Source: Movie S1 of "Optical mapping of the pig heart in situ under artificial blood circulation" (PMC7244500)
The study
The authors adapt optical mapping, which films voltage-sensitive fluorescent dyes with a fast camera, to record electrical activity on the heart surface of anaesthetised, open-chest pigs (35–40 kg).

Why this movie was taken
It belongs to the first experiments, in which the heart still pumps the animal's own blood and no drug is given to stop contraction. Instead, a metal frame with a 40 × 40 mm window, attached mostly over the right ventricle, holds part of the front surface still. The matching figure used atrial pacing every 500 ms. The dye is di-4-ANBDQBS, a near-infrared dye whose fluorescence changes with membrane voltage, excited with red light (about 660–671 nm) and collected above 720 nm. The signal is shown in a red scale; the legend does not say whether brighter means more excited. Single panel; the printed clock runs from 2 to 500 ms, 2 ms per frame (500 frames per second), covering one stimulation period. Scale bar 10 mm.

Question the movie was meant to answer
How does the voltage signal change over time and across the mapped surface during one stimulation period, and how evenly can it be recorded in a mechanically held heart?

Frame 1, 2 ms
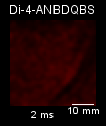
The ventricular wall of a living pig's heart, mostly right ventricle, is being filmed while it still pumps the animal's own blood. Its myocytes are joined by gap junctions. Normally an atrial impulse is delayed in the AV node, then spreads through the His-Purkinje network to the working muscle. Sodium current depolarises each cell within milliseconds, calcium current holds a plateau of a few hundred milliseconds and triggers contraction, and potassium currents restore rest. Di-4-ANBDQBS in the membranes reports this voltage, averaged over many cells and some depth of wall; its long wavelengths are less absorbed by haemoglobin. The movie follows one 500 ms cycle to ask how evenly that signal survives when only a frame restrains the beating muscle.

At 2 ms the mapped muscle gives a low, patchy signal with no activation front crossing it. The ventricle is probably in diastole, at resting potential, since an atrially paced impulse would still have to cross the AV node if the clock starts near the stimulus. One frame cannot prove this, because the signal's polarity is unstated. A curved band of weaker signal runs beside a parallel band of stronger signal. Such a pair probably marks a coronary vessel or fat-filled groove: either it covers dye-loaded muscle, or the wall has shifted it slightly from the position the signal is measured against. One frame cannot separate these.

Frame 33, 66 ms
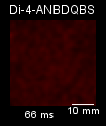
The ventricular muscle still shows no activation wave up to 66 ms. A front would bring a rapid local change that spreads, but here the signal only becomes more even. This fits a ventricle still in diastole while the paced impulse crosses the atria and AV node, although the movie shows neither.

What changes is the curved band. It holds until about 20 ms, then its strong edge weakens while the weak strip beside it rises, and by 66 ms less than a third of its contrast is left. Muscle along the upper frame also gains signal slowly and steadily. Opposite changes on two sides of one line suggest wall movement: a vessel or groove shifting under the fixed camera leaves a paired residue, which fades as the wall returns to its reference position, probably during late relaxation or filling. Locally late repolarisation could contribute, but would not easily explain the opposite signs. Muscle that is simply covered or missing is unlikely to be the whole cause, since that would not fade within 66 ms.

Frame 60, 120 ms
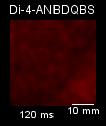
Ventricular excitation has probably just reached the surface. From about 110 ms the signal climbs ever faster in a patch of muscle about a centimetre across, in the corner of the window beside the scale bar, and by 120 ms it has made just over half of its rise, while most of the remaining wall stays near its earlier level. This rapid local onset is what sodium-current depolarisation should produce, so a stronger signal probably means depolarised muscle; spread into neighbouring muscle would support this. The delay fits atrial conduction, AV nodal delay and His-Purkinje travel, if the clock starts near the stimulus. The patch may be an epicardial breakthrough: in healthy pig left ventricle most Purkinje cells lie in the middle of the wall (PMC6370232), so excitation need not start only at the inner surface. Because the patch meets the window's edge, a front entering from outside is also possible.

Before this, the curved band disappears at about 78 ms, when the wall looks most even, and returns faintly by 110 ms with its two sides reversed: a weak strip now lies where the edge had been strong, and the muscle of the patch is slightly stronger. That slow reversal looks like the wall moving past its reference position the other way, perhaps as atrial contraction adds late filling, rather than like activation.

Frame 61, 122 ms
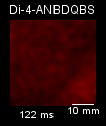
The patch of muscle beside the scale bar is in the steep part of its depolarisation: from 120 to 122 ms it goes from a little over half to about 70 per cent of its rise, so the onset was not a single-frame flicker. A myocyte's own upstroke takes only a millisecond or two, but the optical one is slower because each pixel averages cells at several depths that fire at slightly different times. In rabbit hearts this dye gave optical upstrokes of about 10 ms during atrial pacing, nearly all of it explained by averaging through the wall (PMC4400155).

The active area is also growing. Muscle along the window's side above the patch passes half of its rise by about 120-122 ms, and the weak oblique strip bordering the patch begins to rise. The steps cover several millimetres in a few milliseconds, faster than the 0.3-0.65 mm per ms measured along pig epicardium (PMC6553519), so plain cell-to-cell travel over the surface is unlikely to explain them alone.

More than a centimetre away, the left-middle part of the wall also rises faintly and diffusely. If real, this is probably Purkinje-driven activation reaching deeper layers first. It is small enough to be a fluctuation in illumination, so only a continued rise would confirm it.

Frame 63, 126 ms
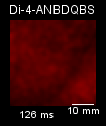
A second, much larger area of ventricular muscle is now depolarising, several milliseconds after the patch beside the scale bar. The faint rise on the left and in the middle of the window continues at 124 and 126 ms, while muscle in the upper right gains little. An illumination fluctuation should have lifted the whole window together, so that alternative is now less likely.

The rise is graded rather than simultaneous. It is furthest on in the lower centre, nearest the oblique strip, where muscle passes half of its rise at about 125 ms; the left and centre are a third to two-fifths of the way, and the upper middle is only about a fifth. Excitation therefore reaches the wall in sequence away from the patch, but over a centimetre or more within a few milliseconds. That is too fast for cell-to-cell conduction over the surface, so Purkinje fibres are probably exciting the wall from within at many points, one after another.

The first patch has reached about 90 per cent of its upstroke. The oblique strip is rising too, with a timing between its neighbours, but by a much smaller amount. It is therefore active late muscle only in appearance: a vessel or fat partly hiding the voltage, or light scattered from both sides, would give such a small, intermediate rise.

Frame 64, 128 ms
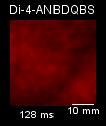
The broad left and middle area of ventricular wall is in the middle of its upstroke: its centre passes half of its rise at 128 ms, about 9 ms after the patch beside the scale bar, which gains little and has nearly finished. The oblique strip between them is also well advanced, further along toward its patch side, though its rise is small. The upper middle lags most, at about a third.

The large area strengthens while its small strong and weak spots stay in place. Sliding muscle would displace that texture, so this favours a voltage change over wall movement. It also fits timing known from other hearts, where shortening starts some milliseconds after the upstroke because calcium must first enter, trigger release and activate the filaments.

The rise has now lasted at least 6 ms. In rabbit hearts 90 per cent of this dye's fluorescence came from the outer 5 mm or so of the wall (PMC4400155), and a wave crossing several millimetres at a few tenths of a millimetre per millisecond would take at least this long. Excitation is therefore probably moving outward through the wall, though this surface view cannot show depth directly.

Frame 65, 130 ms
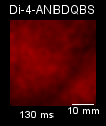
The broad left and middle area of ventricular wall is still in its upstroke, with muscle joining at different depths or moments. Its centre rises again from 128 to 130 ms, to about two-thirds of its final rise, and now matches or slightly exceeds the patch beside the scale bar. That patch barely changes, so most of its cells have probably passed from the sodium-driven upstroke into the early, calcium-supported plateau.

The upper middle muscle, last in the sequence, now reaches half of its rise, and the far upper right is rising as well, though by a much smaller amount. From the patch to the upper middle, about 3 cm, half-rise has taken some 12 ms, or about 2.5 mm per ms. Pig epicardium conducts several times more slowly (PMC6553519), so this apparent sweep is better explained by Purkinje fibres delivering excitation to successive parts of the wall.

The oblique strip looks weak because its rise is small, not because it is late: most of that rise is already over. A groove whose vessel and fat hide much of the voltage signal, perhaps the interventricular one, would explain this. The areas on either side might then be fed by different bundle branches, though this is a guess.

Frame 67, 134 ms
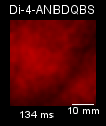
The broad area of ventricular wall is completing its depolarisation, and its muscle now gives a stronger signal than the patch beside the scale bar, which gains little. This need not mean a more positive membrane voltage: dye fluorescence also depends on staining, illumination and how much excited muscle contributes to each pixel, so timing is the safer comparison. The centre takes about 13 ms to go from a tenth to nine-tenths of its rise, far longer than a single myocyte's upstroke, so each pixel probably still mixes excited cells with cells being recruited at other depths.

The upper middle muscle strengthens most between 130 and 134 ms, reaching about four-fifths of its rise. It is the last part of the broad area to fire, later than muscle both toward the oblique strip and toward the left margin, so excitation may be closing in on it from two sides, or its Purkinje input may simply come later.

The oblique strip and the upper right have risen as well and are nearly complete, but by only about a quarter to a third of the central muscle's gain. The strip's timing lies between its two neighbours, which fits a covered groove lit partly by scattered light better than muscle that has yet to fire.

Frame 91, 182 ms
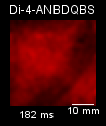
The ventricular muscle has completed its upstroke and entered the plateau, and contraction is now probably distorting the optical signal. The broad area gains a little more by about 142 ms, then its centre stays strong through 182 ms. This fits inward calcium current roughly balancing outward potassium current while calcium released inside the cells activates the filaments.

From about 144-150 ms, slower local changes appear. Muscle along the upper and left margins weakens, small strong and weak spots sharpen, and the patch beside the scale bar strengthens against an increasingly straight border. Repolarisation beginning within some 20 ms of activation would be far too early for pig ventricle, and would not explain these opposite changes, so shortening and sliding of the wall under the frame is more likely.

The oblique strip reaches a small peak at about 140 ms. Its upper part then weakens and widens, while its middle begins to strengthen on the side toward the broad area. Neither change resembles a second, late activation. A vessel or groove that is both partly hiding the muscle and now being moved by it would explain both the small upstroke and these slower changes.

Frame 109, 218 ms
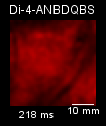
The ventricular muscle is still in its plateau, some 90 ms after activation, while the contracting wall probably keeps deforming beneath the frame. The centre of the broad area keeps nearly nine-tenths of its rise from 182 to 218 ms, and the patch beside the scale bar holds, so no repolarisation wave crosses the wall. The slight fade could be early plateau decline as calcium current inactivates, or movement.

The clearest change is in the oblique strip. From about 200-206 ms a stronger line emerges within it, leaving a narrow, curved weak line against the patch. This takes over 10 ms, too slow and too late for an upstroke. The pair lies in the same place, with strong and weak sides in the same order, as the residue seen at 2 ms, and the reverse of the faint pair seen just before activation. A vessel or groove is therefore probably being pulled back across its reference position as the muscle shortens, and the earlier breadth and weakness of the strip must have come partly from movement as well as from covering.

The weak upper and left margins deepen along straight edges parallel to the window, suggesting muscle sliding or being shaded beside the metal frame. Voltage there is unreliable.

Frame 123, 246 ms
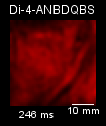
The ventricular muscle is still in its plateau, about 120 ms after activation, but the signal is now shaped more by the contracting wall than by voltage. In the broad area the signal fades slowly and unevenly, a little more toward the left and lower parts relative to their own rise, while its centre keeps over three-quarters of its rise. No repolarisation front crosses it. Calcium current inactivating as potassium current grows could cause a gentle decline like this, but so could shortening that moves dye-loaded muscle across each pixel.

The stronger line in the oblique strip sharpens steadily, its contrast with the weak line roughly doubling, and lengthens toward the upper right, until it runs along the weak line for about 3 cm. Growth over some 30 ms, along a fixed anatomical border and beside muscle that is fading, again points to a vessel or groove shifting or folding as the wall shortens. The line is still strengthening at 246 ms, so the wall has not yet reached its most deformed state. The inner part of the patch beside the scale bar also weakens, next to this moving border, so that loss cannot safely be called repolarisation on its own.

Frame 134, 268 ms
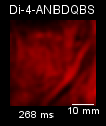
The ventricular muscle is probably drifting through the late plateau, about 140 ms after activation, as calcium current wanes and delayed-rectifier potassium currents grow. Between 246 and 268 ms the broad area fades gradually, including its centre and more clearly its upper part, with no moving front. Its small strong and weak spots stay in place, so a slow loss of membrane voltage is a better candidate here than before. Fast final repolarisation has not evidently begun; in pig ventricle paced at this rate, it would usually come later.

Movement still contributes. The stronger line along the groove or vessel keeps strengthening while the nearby muscle fades, and the outer edge of the patch beside the scale bar, close to the frame, holds or even gains slightly while its inner part weakens. Voltage recovery alone would not produce such opposite trends. Deepening along the upper margin, near the frame, is likewise unsafe to read as early repolarisation.

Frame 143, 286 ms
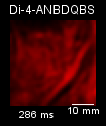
The broad area of ventricular muscle is probably moving from late plateau into early repolarisation, about 160 ms after activation, as outward potassium current begins to outweigh the waning calcium current. Its signal fades steadily from 268 to 286 ms across the centre and upper part, the centre going from about two-thirds to half of its rise, without a sudden step or moving front. Such a gradual loss would fit many cells, at different depths and with slightly different action potential durations, recovering out of step.

The line along the groove or vessel gains only a little, while the weak line beside it deepens, so the wall is still deforming there, but the muscle's fine texture in the broad area stays in place. Fading while that texture holds still strengthens the case for a voltage change, though movement toward or away from the camera could still contribute.

The inner part of the patch beside the scale bar, although excited about 9 ms earlier, fades by a similar share over the same interval. Recovery is therefore roughly in step on both sides of the groove. Only the patch's outer edge, a few millimetres next to the frame, changes little, and there movement is probably masking the decline.

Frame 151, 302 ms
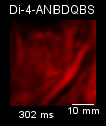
The broad area of ventricular muscle is probably continuing to repolarise, about 175 ms after activation, as delayed-rectifier potassium currents gain on the remaining calcium current. Its signal falls steadily and somewhat faster from 286 to 302 ms, most clearly in the centre and upper middle, again without a travelling front or sudden drop. Inward-rectifier current, which usually speeds the last part of recovery, has therefore not evidently taken over in most cells at once.

The line along the groove or vessel stays strong and in place, and the muscle's texture keeps its position, so the wall is probably still held in its contracted shape. Voltage can fall while shape persists, because relaxation must wait for calcium to be pumped back into the sarcoplasmic reticulum or out of the cell.

The inner part of the patch beside the scale bar keeps falling in step with the broad area. Its outer edge fades too, but proportionally only about half as fast. Longer action potentials in that narrow edge are possible, but a lasting movement offset beside the frame is more likely, since the same patch recovers normally a few millimetres away.

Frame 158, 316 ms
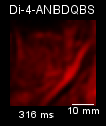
The broad area of ventricular muscle is now probably well into repolarisation, about 190 ms after activation. Its signal drops again from 302 to 316 ms across the centre and upper middle, at the fastest rate of the whole recovery, almost together and without a moving front. In pig ventricle paced at this rate, action potentials commonly last roughly 200-250 ms, so the timing suits delayed-rectifier current giving way to inward-rectifier current, cell by cell. The lack of a front fits electrical coupling, which pulls neighbouring myocytes toward similar recovery times, although averaging through the wall could also blur one.

The line along the groove or vessel does not fade with the muscle, so dimmer illumination or dye bleaching cannot easily explain the loss. It also implies that the line's signal comes mostly from displaced tissue rather than voltage. As the voltage part shrinks, the fixed streaks and spots stand out more, suggesting the wall is still deformed. The inner part of the patch beside the scale bar falls along with the broad area; only its outer edge, next to the frame, fades so slowly that its recovery remains unreadable.

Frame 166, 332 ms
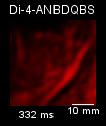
Most myocytes in the broad area are probably in late repolarisation, about 205 ms after activation. Their signal falls steadily from 316 to 332 ms, leaving the muscle between the fixed streaks only weakly fluorescent. As inward-rectifier current brings these cells back toward rest, their sodium channels can recover from inactivation, so the wall should be excitable again well before the next paced beat.

The upper and left parts are now dimmest, while the lower centre, toward the groove or vessel, keeps more signal. That could mean slightly earlier recovery above, but no boundary travels across the muscle, and the upper margin was already dark from movement, so I would not read a repolarisation order from it.

The line along the groove, the streaks and the outer patch beside the scale bar barely change. The wall therefore probably remains deformed while voltage recovers, as expected if calcium removal and relaxation lag behind. The surviving pattern is probably mostly mechanical offset, so absolute signal level no longer reports voltage evenly.

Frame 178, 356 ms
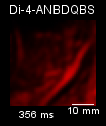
Most myocytes in the broad area are probably close to resting potential, about 230 ms after activation, with inward-rectifier current holding them there. Their signal still sinks between 332 and 356 ms, but more slowly than before, as expected when few cells are left to recover. By 356 ms, however, it lies below its level just before activation, slightly in the centre and far more in the upper middle. Repolarisation should return it to that level and not beyond, so the remainder is probably a movement offset left by a wall that is still displaced. The muscle along the upper margin is so dark that it may have reached the bottom of the display range, which would hide any further fall.

The line along the groove or vessel and the outer edge of the patch beside the scale bar also dim a little, while keeping their shape and position. This could be a last voltage component leaving those areas, or the wall shifting slightly in depth. It does not look like relaxation, which should move the line or shrink its contrast with the dark strip; that contrast is still growing slightly. The muscle therefore probably remains deformed after its voltage has largely recovered, so mechanical recovery lags electrical recovery.

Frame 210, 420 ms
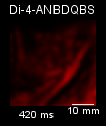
The ventricular muscle is probably electrically at rest, almost 300 ms after activation, while the wall is starting to relax slowly. The centre of the broad area sinks a little further until about 378 ms, then stays level, still somewhat below where it stood before activation. Part of the upper middle becomes slightly stronger again after about 390 ms, while the lower left loses nearly half of its signal. Such opposite changes suggest tissue movement rather than voltage.

The line along the groove or vessel is at its strongest contrast near 356 ms, then narrows and fades, mostly after about 378 ms, yet stays in place beside the dark strip. The outer edge of the patch near the scale bar dims but remains strong, and the upper middle does not dim, so general loss of light is unlikely. This shrinking contrast, which begins only now, fits muscle lengthening as calcium is pumped back into the sarcoplasmic reticulum and cross-bridges detach, although late local repolarisation cannot be excluded.

If the cycle repeats, the edged band seen at 2 ms was probably the remainder of this same deformation from the preceding beat, with relaxation finishing only after the next stimulus.

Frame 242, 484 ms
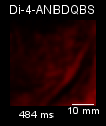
The ventricular muscle is probably still electrically at rest while the wall goes on relaxing toward its starting shape. No region brightens abruptly or recruits its neighbours, so no new activation is seen before the next stimulus is due.

The line along the groove or vessel fades mainly between about 430 and 462 ms, then changes little, and the streak near the left margin nearly disappears. The centre of the broad area hardly dims, so bleaching or falling illumination cannot easily explain this. The loss of contrast fits displaced tissue sliding back as calcium is removed from the myofilaments and blood refills the chamber.

The outer patch beside the scale bar now fades too, though it remains strongest. So late and so slow, this is more likely returning muscle than delayed repolarisation. The line and dark strip persist at 484 ms, supporting the idea that the band seen at 2 ms was residual deformation from the preceding beat.

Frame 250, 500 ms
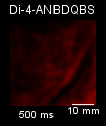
The ventricular muscle ends the 500 ms cycle probably at resting potential, ready for the next impulse, with a little deformation left in the wall. Between 484 and 500 ms no region shows an abrupt rise like the one near 120 ms. The line along the groove or vessel and its dark strip stay in place with only slight softening, and the outer edge of the patch beside the scale bar remains strongest, so late relaxation or filling seems slow here.

The cycle closes on a weak strip edged by stronger signal, in the same place and order as it began at 2 ms. This supports reading that first band as deformation carried over from the preceding beat, but the match is imperfect: the contrast is about one and a half times larger at the end, and the broad area is somewhat weaker. Beats may differ, or the recording may drift, so a second beat would be needed to prove it.

Over the whole period, the upstroke is the most trustworthy electrical event, because it largely precedes shortening; in contracting hearts generally, motion distorts baseline and recovery far more than the upstroke (PMC10952556). Plateau and recovery remain readable in the broad area and the inner patch, but not evenly: beside the groove, in the patch's outer edge and near the frame, movement probably dominates.

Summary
Ventricular myocytes, coupled by gap junctions, are normally excited through the AV node and Purkinje network. Sodium current depolarises them, calcium current sustains the plateau and triggers contraction, and potassium currents restore rest. Until about 110 ms the mapped wall shows no activation. A paired strong and weak band along a curved groove or vessel fades by about 78 ms, probably movement left from the preceding beat, then returns faintly with its sides reversed, perhaps from late filling. From about 110 ms a patch beside the scale bar depolarises, half-way by 119 ms. Activation then appears in sequence across the wall: the oblique strip weakly at 122-126 ms, the lower centre at about 125, the left and centre at 127-128, and the upper middle last at about 130 ms. The broad area peaks near 142 ms, so stronger signal probably means depolarised muscle. From about 144-150 ms, opposite local changes suggest that contraction is distorting the wall. The broad area and the inner patch then fade together, fastest at about 302-316 ms, which is probably repolarisation, and are near their pre-activation level by about 332-356 ms. The groove's contrast grows until about 356 ms and fades mainly after 378 ms, suggesting that relaxation lags electrical recovery. Some deformation remains at 500 ms.

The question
The movie answers this partly. Depolarisation crosses the window, about 3 cm from the patch to the upper middle, in some 12 ms (compare 118, 122, 126, 130 and 134 ms), then the signal holds and declines gradually without a travelling recovery front (246, 316 and 356 ms). Recording is uneven. The upstroke is the most reliable part, and the broad area gives a plausible whole action potential, half-recovered about 160 ms after activation. In the same paper's movie of a chemically arrested heart with the same dye and pacing, that interval is nearer 190 ms, so movement may shorten it here, although the hearts and conditions differ. Beside the groove, at the patch's outer edge and along the frame, movement probably dominates from about 150 ms, clearest at 246 and 316 ms. By 356 ms parts of the wall read below their level before activation, and the stronger contrast at 500 ms than at 2 ms shows that baseline is not fully restored. Raw traces and motion tracking would be needed to measure action potential duration.

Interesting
First, activation is graded, with the patch about 9 ms ahead of the broad area's centre, and its apparent speed of about 2.5 mm per ms is several times faster than conduction measured along pig epicardium (PMC6553519). Purkinje fibres delivering excitation to successive parts of the wall could explain this, perhaps from different bundle branches on either side of the groove. I am fairly confident of the sequence, but unsure of its cause. The strip's own rise is small and intermediate in time, so scattered light or spatial smoothing may contribute to it. Endocardial mapping, or pacing each branch separately, would test it.

Second, the broad area recovers without a visible front, and the inner part of the early patch recovers nearly in step with it, so the activation delay is not clearly repeated at recovery. Coupling may synchronise recovery, but blurring through the wall and movement are serious alternatives. The patch's outer edge fades much more slowly, which is more likely movement beside the frame than a longer action potential. My confidence is low. Monophasic action potential electrodes in both areas, or mapping with contraction blocked, would separate these.

Third, groove contrast outlasts voltage and is stronger at 500 ms than at 2 ms, with its sides in the same order at both times and reversed just before activation. Slow relaxation is likely, with moderate confidence, but the mismatch means that residue carried over from the previous beat is not proven: drift or beat-to-beat variation could contribute. Several consecutive beats, surface markers, ventricular pressure and different pacing rates would test it.

